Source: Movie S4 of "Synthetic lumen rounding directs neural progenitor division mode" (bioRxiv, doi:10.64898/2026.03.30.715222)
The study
The authors change tissue shape in human cerebral organoids, grown from induced pluripotent stem cells, and ask whether this affects how apical progenitors, which divide at the lumen surface, orient their divisions. Here they use OptoShroom3, a two-part version of Shroom3 that joins under blue light and is designed to induce apical constriction.

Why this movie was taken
It compares neural buds with and without light in the same organoid. Confocal live imaging, day 14 and day 15 organoids; which panels are which day is not stated. Top row: Control, not illuminated (grey bulb). Bottom row: ON, illuminated locally at 488 nm (lit bulb). Filming follows 1 h of photostimulation; whether light continued during filming is not stated here. Greyscale is SiR-tubulin (microtubules, including mitotic spindles). Added white arrows mark spindles; numbers give the cleavage plane angle to the lumen surface, in 15° classes from 0° (horizontal, parallel) to 90° (vertical, perpendicular). Printed clock: 0 to 170 min. Scale bar (white block) 10 µm.

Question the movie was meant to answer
How are cleavage planes oriented in dividing cells of illuminated and non-illuminated buds?

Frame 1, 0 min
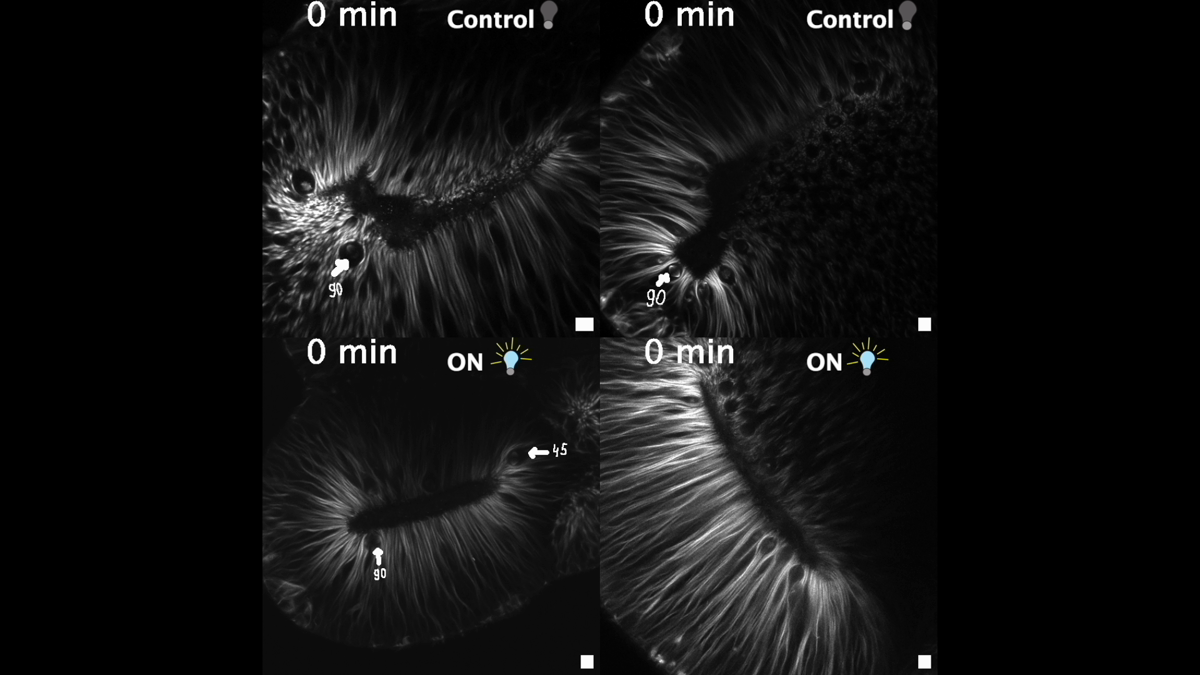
Each neural bud is a pseudostratified neuroepithelium wrapped around a fluid-filled lumen. SiR-tubulin shows its apical progenitors as long microtubule bundles running from the lumen outward, with dark gaps where nuclei probably exclude tubulin. In such epithelia, nuclei move toward the lumen before mitosis, where the cell rounds up and swaps its interphase array for a spindle. A vertical cleavage plane (90°) generally lets both daughters share the apical surface; a more horizontal one can leave one daughter without it.

Shroom3 normally recruits Rho kinase to apical junctions, so myosin contracts the cell apex. OptoShroom3 puts this under blue light, testing whether the resulting shape change alters spindle orientation.

After the hour of stimulation, all four buds remain radially organised, and dark, rounded cells sit near the lumen. Each control bud has one cell marked 90°; in the second, two tubulin caps face each other along the lumen, as expected for a vertical plane. One illuminated bud has a 90° division along its flank and a 45° division near the lumen's end; the other has none marked yet. The illuminated lumens are narrow slits and the control lumens more irregular. A companion film of the first illuminated bud shows the slit already present when the light began and only slightly smaller an hour later (roughly 6% shorter, 12% narrower), so the slit form itself is not a light effect. Where control microtubules appear as dots, the section probably cuts cells obliquely.

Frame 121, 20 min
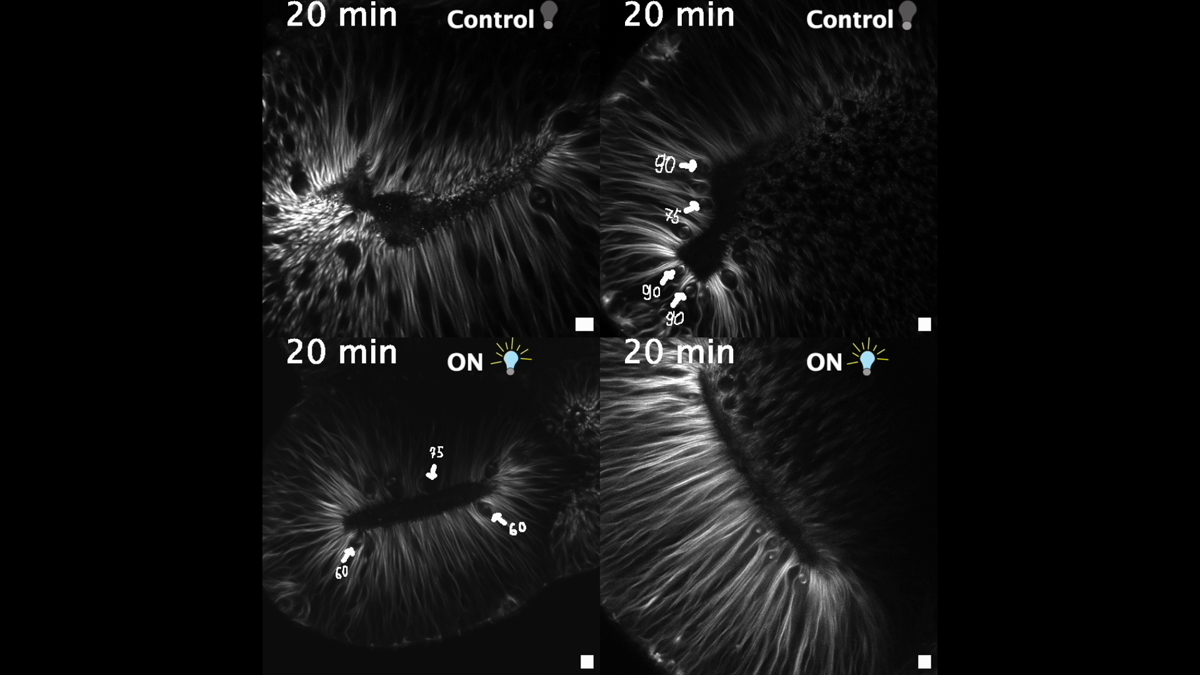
Progenitors in several buds are entering or passing through mitosis, swapping their long interphase microtubules for compact spindles beside the lumen. In the second control bud, the cell marked 90° at the start divides vertically: its two tubulin caps move apart along the lumen by 10 min, and by 20 min the cell has narrowed around a bright arc at the lumen, probably the forming midbody. The first control bud's 90° cell becomes two-lobed by 10 min and loses its mark as it narrows, so it probably divided too, while another rounded cell with a tubulin-rich centre appears along the opposite stretch of lumen. In the second illuminated bud, two dark cells near the lumen's lower end now contain small bright tubulin spots, probably centrosomes nucleating spindle microtubules. Their divisions are still unscored.

The marked planes begin to differ: the second control bud now has three at 90° and one at 75°, while the first illuminated bud has one at 75° and two at 60°, its earlier 45° mark gone. The 60° mark close to the former 90° cell belongs to a neighbour, because the 90° cell persists beside it as a narrowing dark profile. With few cells, nearly all from one bud per condition, this is only suggestive. Lumen shape barely changes.

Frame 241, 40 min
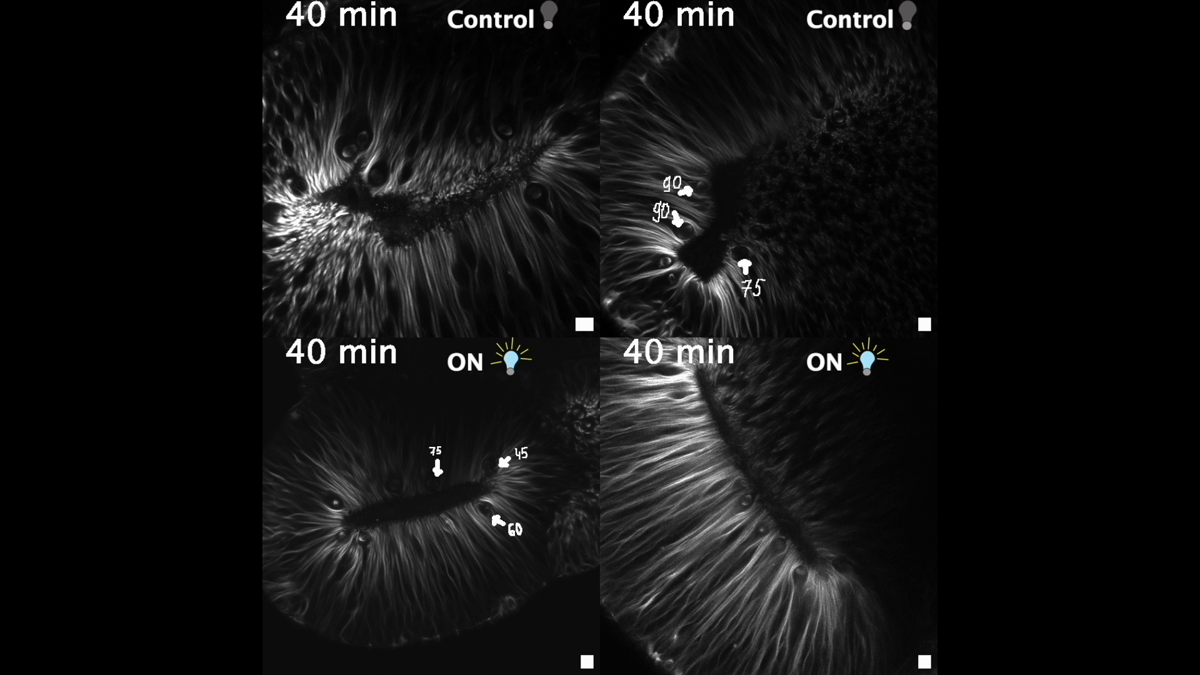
Apical progenitors keep moving through mitosis at the lumen, and the marks now follow cells from spindle to division. In the first illuminated bud, the 60° division near one lumen end and a 45° division across the lumen, marked by 30 min, are both still marked now. No cell that can be followed has changed class. That could mean spindles anchored to the cortex, probably by the dynein-linked machinery known from other epithelia, but equal marks may also be one angle assigned to a whole division. The other 60° mark is gone. Two rounded cells now lie there, each with its own bright tubulin focus, so they look like neighbouring progenitors entering mitosis rather than daughters, which would rebuild long arrays.

In the second control bud, a rounded cell already present at 20 min is scored 90° by 30 min and stays so, enlarging by 40 min as its compact spindle disperses, probably in anaphase. The 75° cell loses its mark by 40 min, leaving a small tubulin arc at the lumen as if finishing division; the new 90° mark belongs to the rounded cell beside it, so no spindle rocked between classes. The marks are now 90°, 90° and 75° here versus 75°, 60° and 45° in the illuminated bud. The contrast continues, but repeated marks on one cell are not new divisions.

Further rounded cells with tubulin foci appear unscored in the other two buds.

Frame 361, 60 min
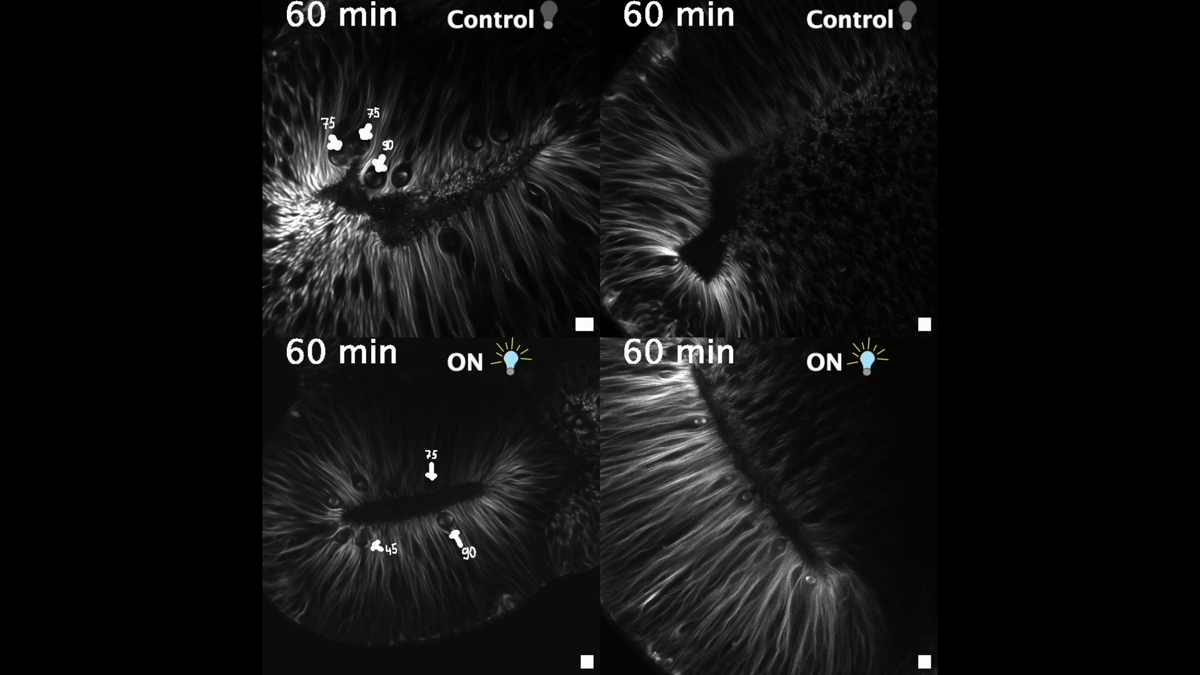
Successive cohorts of apical progenitors are passing through mitosis, so the first control bud now supplies the readings. Two adjoining rounded cells there, already tubulin-rich at 40 min, are scored 75° one after the other; in the first, the tubulin masses have pulled apart by 60 min, indicating anaphase. A third, rounded since 40 min, is scored 90°, while its neighbour, a narrow dark gap at 40 min, is round with a spindle by 50 min. Rounding and spindle assembly can therefore fit within about 10 min; marks come later, on spindles already formed. Across the lumen, an unscored cell that was round at 20 min has a short bright tubulin rod at 60 min, probably a midbody.

In the second control bud, the 90°, 90° and 75° divisions persist to 50 min, when bright tubulin arcs sit at the lumen end of the 90° cells. By 60 min the marks are gone and interphase-like bundles line that stretch again. The arcs probably mark furrows closing toward the lumen, so both daughters should meet the apical surface.

The first illuminated bud loses its earlier 45° and 60° marks, and one of the two cells that had just entered mitosis near the opposite lumen end is scored 45°. A 90° appears along the flank, and a 75° is kept. Illuminated cells thus still divide vertically, so the contrast is a broader spread, not a switch. Paired tubulin foci appear in the second illuminated bud, still unscored.

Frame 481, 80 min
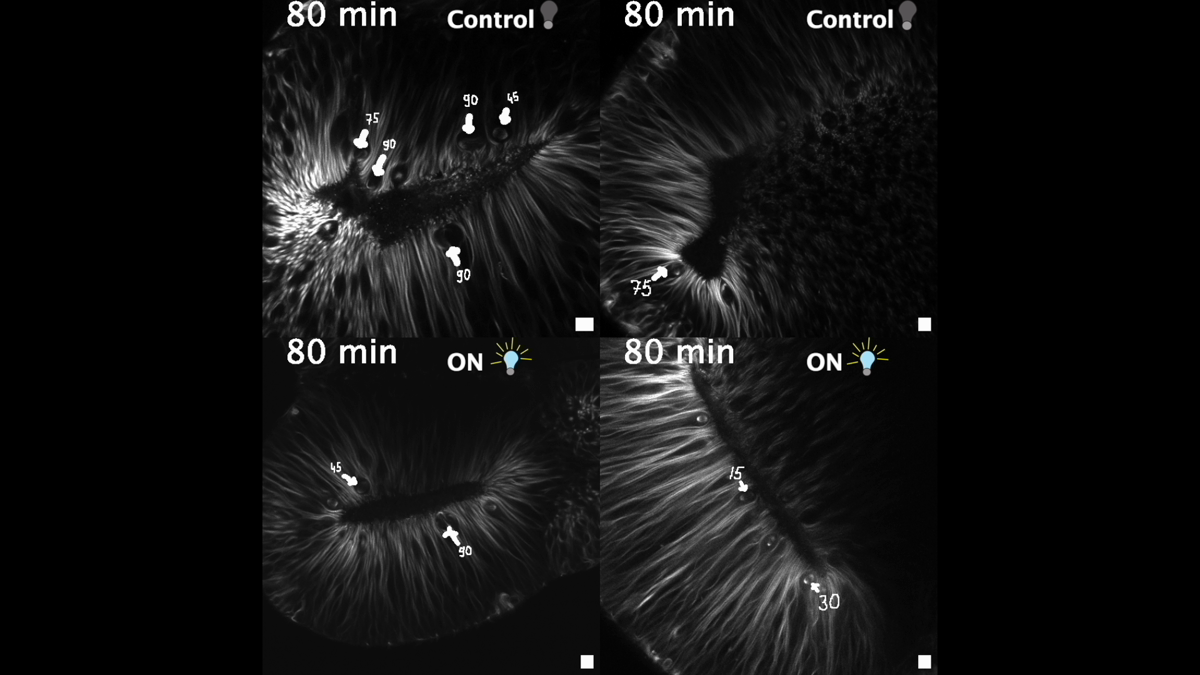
Apical progenitors in the second illuminated bud now give the flattest cleavage planes so far. Two rounded cells there, tubulin-rich at 60 min, are scored 15° and 30° by 70 min and keep those marks to 80 min. In the 30° cell, if its position identifies it correctly, the line between the poles swings by roughly 60° between 60 and 70 min before holding still, so its spindle turned before it settled. Divisions this close to horizontal would probably put one daughter at the lumen and the other basally, without apical attachment. In mouse cortex, reorienting divisions increases basal progenitors (PMC12871468), but daughter fate is not seen here. If light is responsible, narrowed apices or junctional tension could misplace the cortical cues that pull on spindle poles; this is a guess. In MDCK cells, OptoShroom3 apices begin to re-expand within about a minute of light ending (PMC9474505), so planes this late need either continued light or a lasting change.

In the first illuminated bud, a cell rounded at 60 min is scored 45°. The flank 90° cell divides visibly: its poles separate by 70 min, and by 80 min two dark lobes lie side by side, parted by a bright line meeting a tubulin arc at the lumen. The first control bud scores two more cells 90° but also one 45°; its flank 90° cell is already two-lobed, and another has entered anaphase. The second control bud gains a 75°. The distributions overlap, although only illuminated cells have yet fallen below 45°.

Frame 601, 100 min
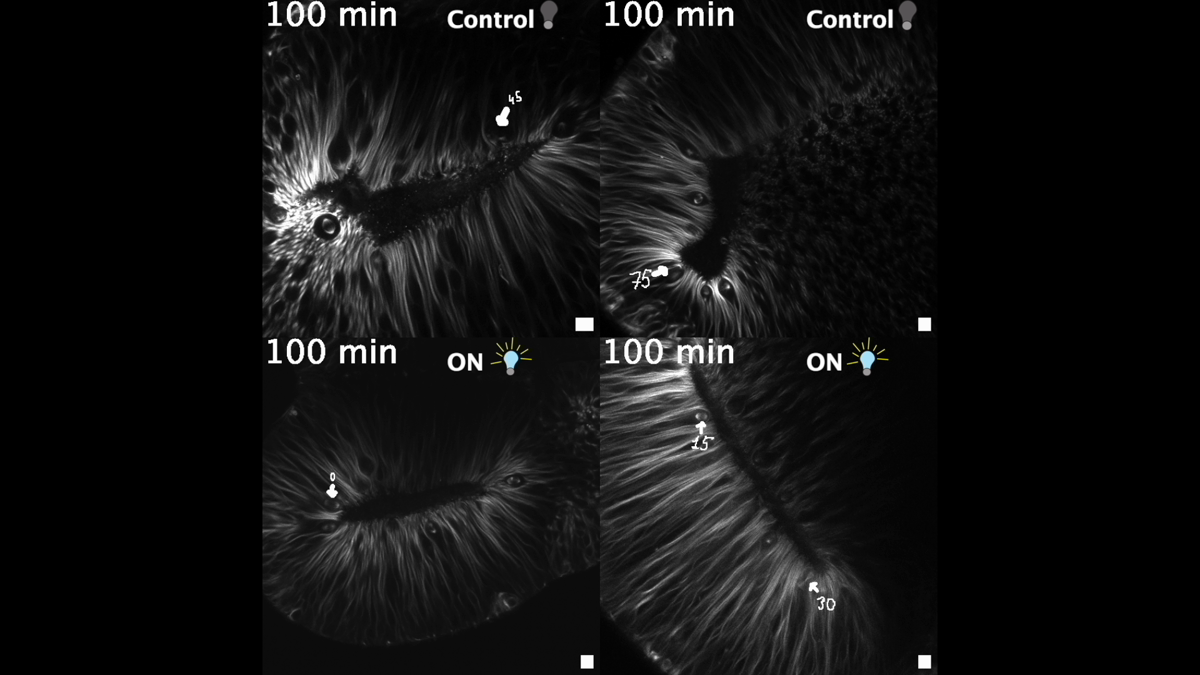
Apical progenitors in the illuminated buds now add the flattest divisions yet. At one lumen end of the first bud, a cell already rounded at 80 min is scored 0° by 90 min; its poles point toward and away from the lumen and move further apart by 100 min, so it is in anaphase. In the second bud, another previously rounded cell is scored 15°, the older 15° mark disappears after 90 min, and the 30° cell shows a thin tubulin strand between its halves at 100 min, probably telophase. Low angles now occur in both illuminated buds and carry through into division, so one aberrant spindle cannot explain them.

The first control bud loses its 75° and three 90° marks by 90 min. Its flank cell has become two narrow daughters side by side at the lumen, lengthening basally by 100 min: a vertical division completed. The 45° cell, which has held a spindle since 40 min, reaches anaphase by 90 min and leaves a small tubulin bar near the lumen by 100. So long a metaphase may partly reflect SiR-tubulin, a taxane derivative that could slow mitosis, though all four buds carry it. The other control's 75° cell is split by a thin partition at 90 min.

New rounded, tubulin-rich cells in both control buds remain unscored. One in the obliquely cut region has a clear two-poled spindle lying in the section, but the lumen surface is not in profile there, so its angle is hard to read.

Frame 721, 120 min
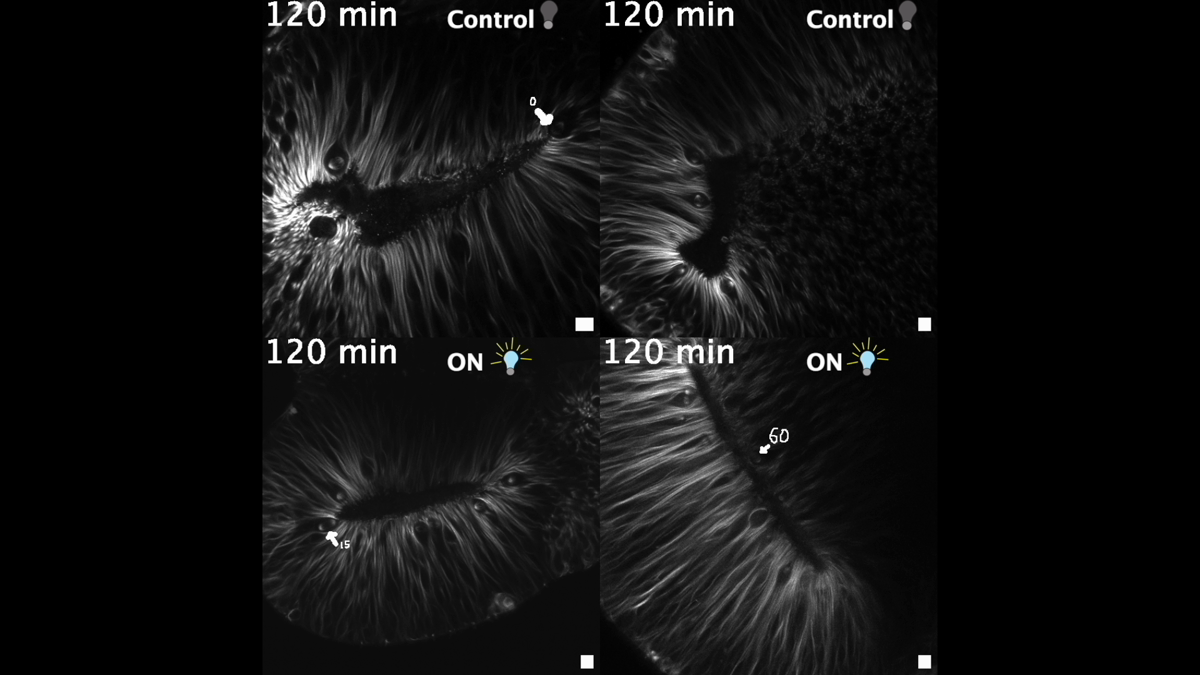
An apical progenitor in the second illuminated bud now completes a nearly horizontal division in view. The 15° cell, whose spindle poles have pointed toward and away from the lumen since 60 min, shows at 110 min two tubulin-rich halves stacked from apical to basal and joined by a bright bundle, the spindle midzone of telophase. By 120 min only remnants remain. One daughter is left next to the lumen and the other behind it, as a horizontal plane predicts.

Progenitors without light can do this too: in the first control bud, a cell at the pointed lumen end, already rounded at 100 min, is scored 0° by 120 min. Low angles are no longer exclusive to illuminated buds, which weakens the contrast. This cell sits where the lumen bends sharply, as do the first illuminated bud's 0° cell, marked until 110 min, and a 15° cell across from it, whose poles separate by 120 min. Local curvature may therefore tilt spindles, or make the reference surface harder to define. Both 15° divisions of the second illuminated bud lay along a straight stretch, so curvature cannot explain every low angle. That bud now scores a 60°.

Mitotic entry is clearest in the first control bud: a flask-shaped, tubulin-poor cell gains a compact, two-poled spindle by 110 min while keeping a basal taper. The spindle in the obliquely cut region broadens and fades by 120 min while the cell stays large, probably anaphase.

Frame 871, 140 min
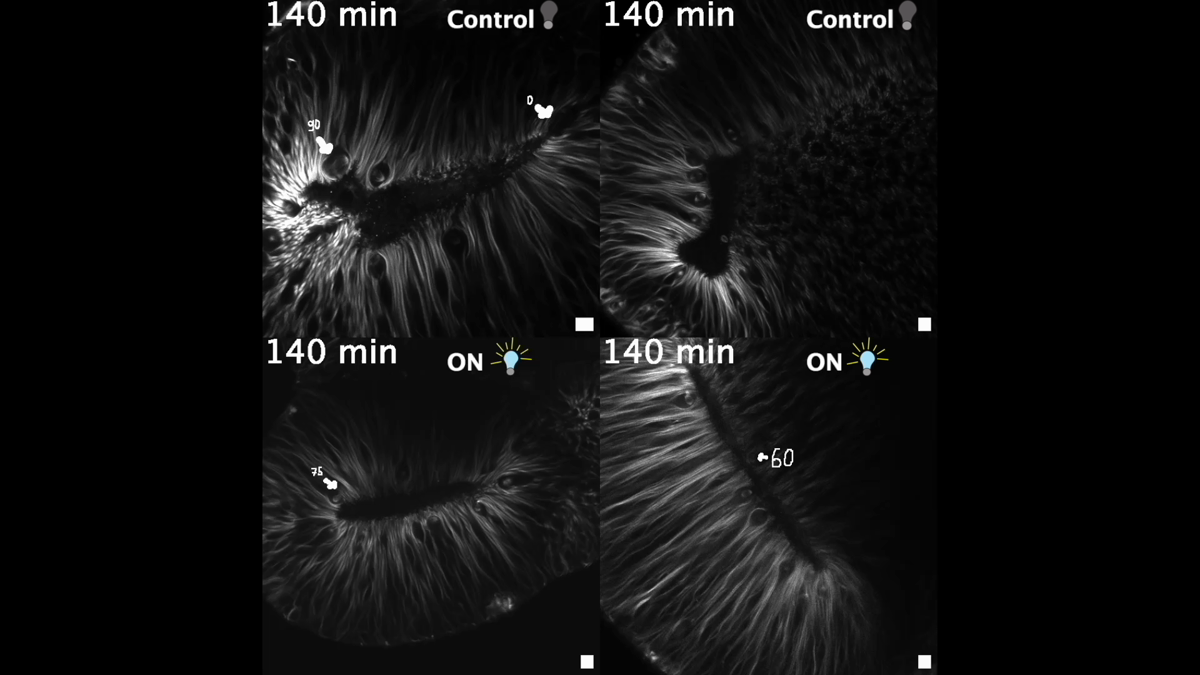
Apical progenitors in the first control bud now show one mitosis from entry to chromosome-separating stages. The flask-shaped cell whose tubulin had compacted by 110 min rounds up, loses its basal taper and is scored 90° at 130 min; by 140 min its spindle has stretched along the lumen, as in anaphase. The spindle was already two-poled 20 min before the first mark, so the delay before a score need not mean slow spindle assembly. Its neighbour along the lumen is a narrow teardrop at 130 min, then a rounded cell with a central tubulin focus at 140. Two more cells on the opposite side round up, still unscored. In the obliquely cut region, the large tubulin-poor cell develops a waist by 130 min and is two narrow gaps joined end to end by 140, so it has probably divided.

The control 0° cell keeps its mark to 140 min; its basal tubulin cap shifts away from the lumen at 130 and has faded by 140, consistent with a horizontal division finishing rather than a fleeting tilt. In the first illuminated bud, a cell already rounded at 120 min is scored 75°. The 15° cell beside it shows only a thin tubulin bar at 130 min, probably its midzone, before the mark disappears; the second bud keeps its 60°. Current angles thus overlap between conditions.

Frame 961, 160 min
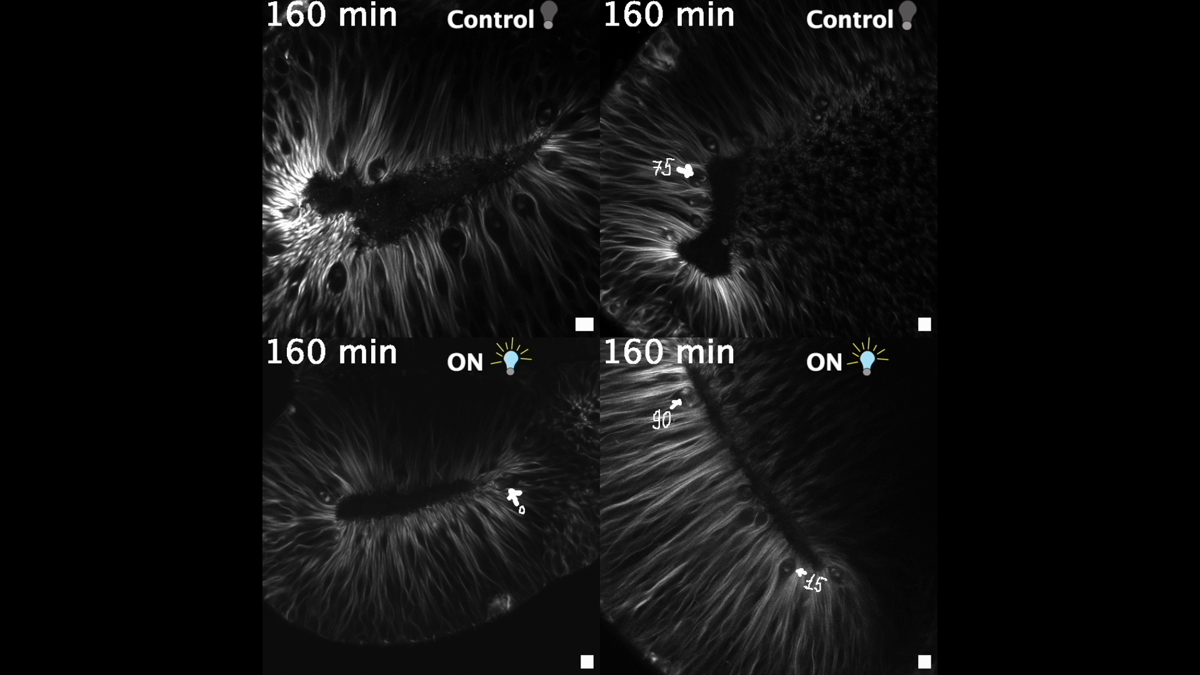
Apical progenitors in the illuminated buds again divide at low angles, but this time where the lumen ends. In the first illuminated bud, a cell already rounded with a tubulin focus at 140 min is scored 0° by 160. At 150 min its two tubulin masses lay across the radial direction, and only at 160 does the cell stretch radially, so either the spindle turned late or the tip geometry makes the angle uncertain. In the second, a cell at the lumen's lower end is scored 15°. Along that bud's straighter flank, another previously rounded cell is 90° from 150 min, its tubulin caps moving apart along the lumen by 160. This favours local curvature as one contributor, alone or together with light, although the two earlier 15° divisions on a straight stretch remain exceptions.

The controls supply a new 75°, marked from 150 min in the second bud, with a tubulin arc at the lumen by 160. In the first, the 0° mark is gone by 150 min, and another rounded cell with a spindle appears near that lumen end by 160. The 90° cell shows a fan of midzone fibres converging on the lumen at 150 min and a bright apical loop, probably the midbody, at 160, so the furrow seems to close toward the apical surface. Its neighbour keeps a central tubulin focus for 20 min without a score, perhaps because its spindle is tilted out of plane. More progenitors have rounded across the lumen, so entry continues.

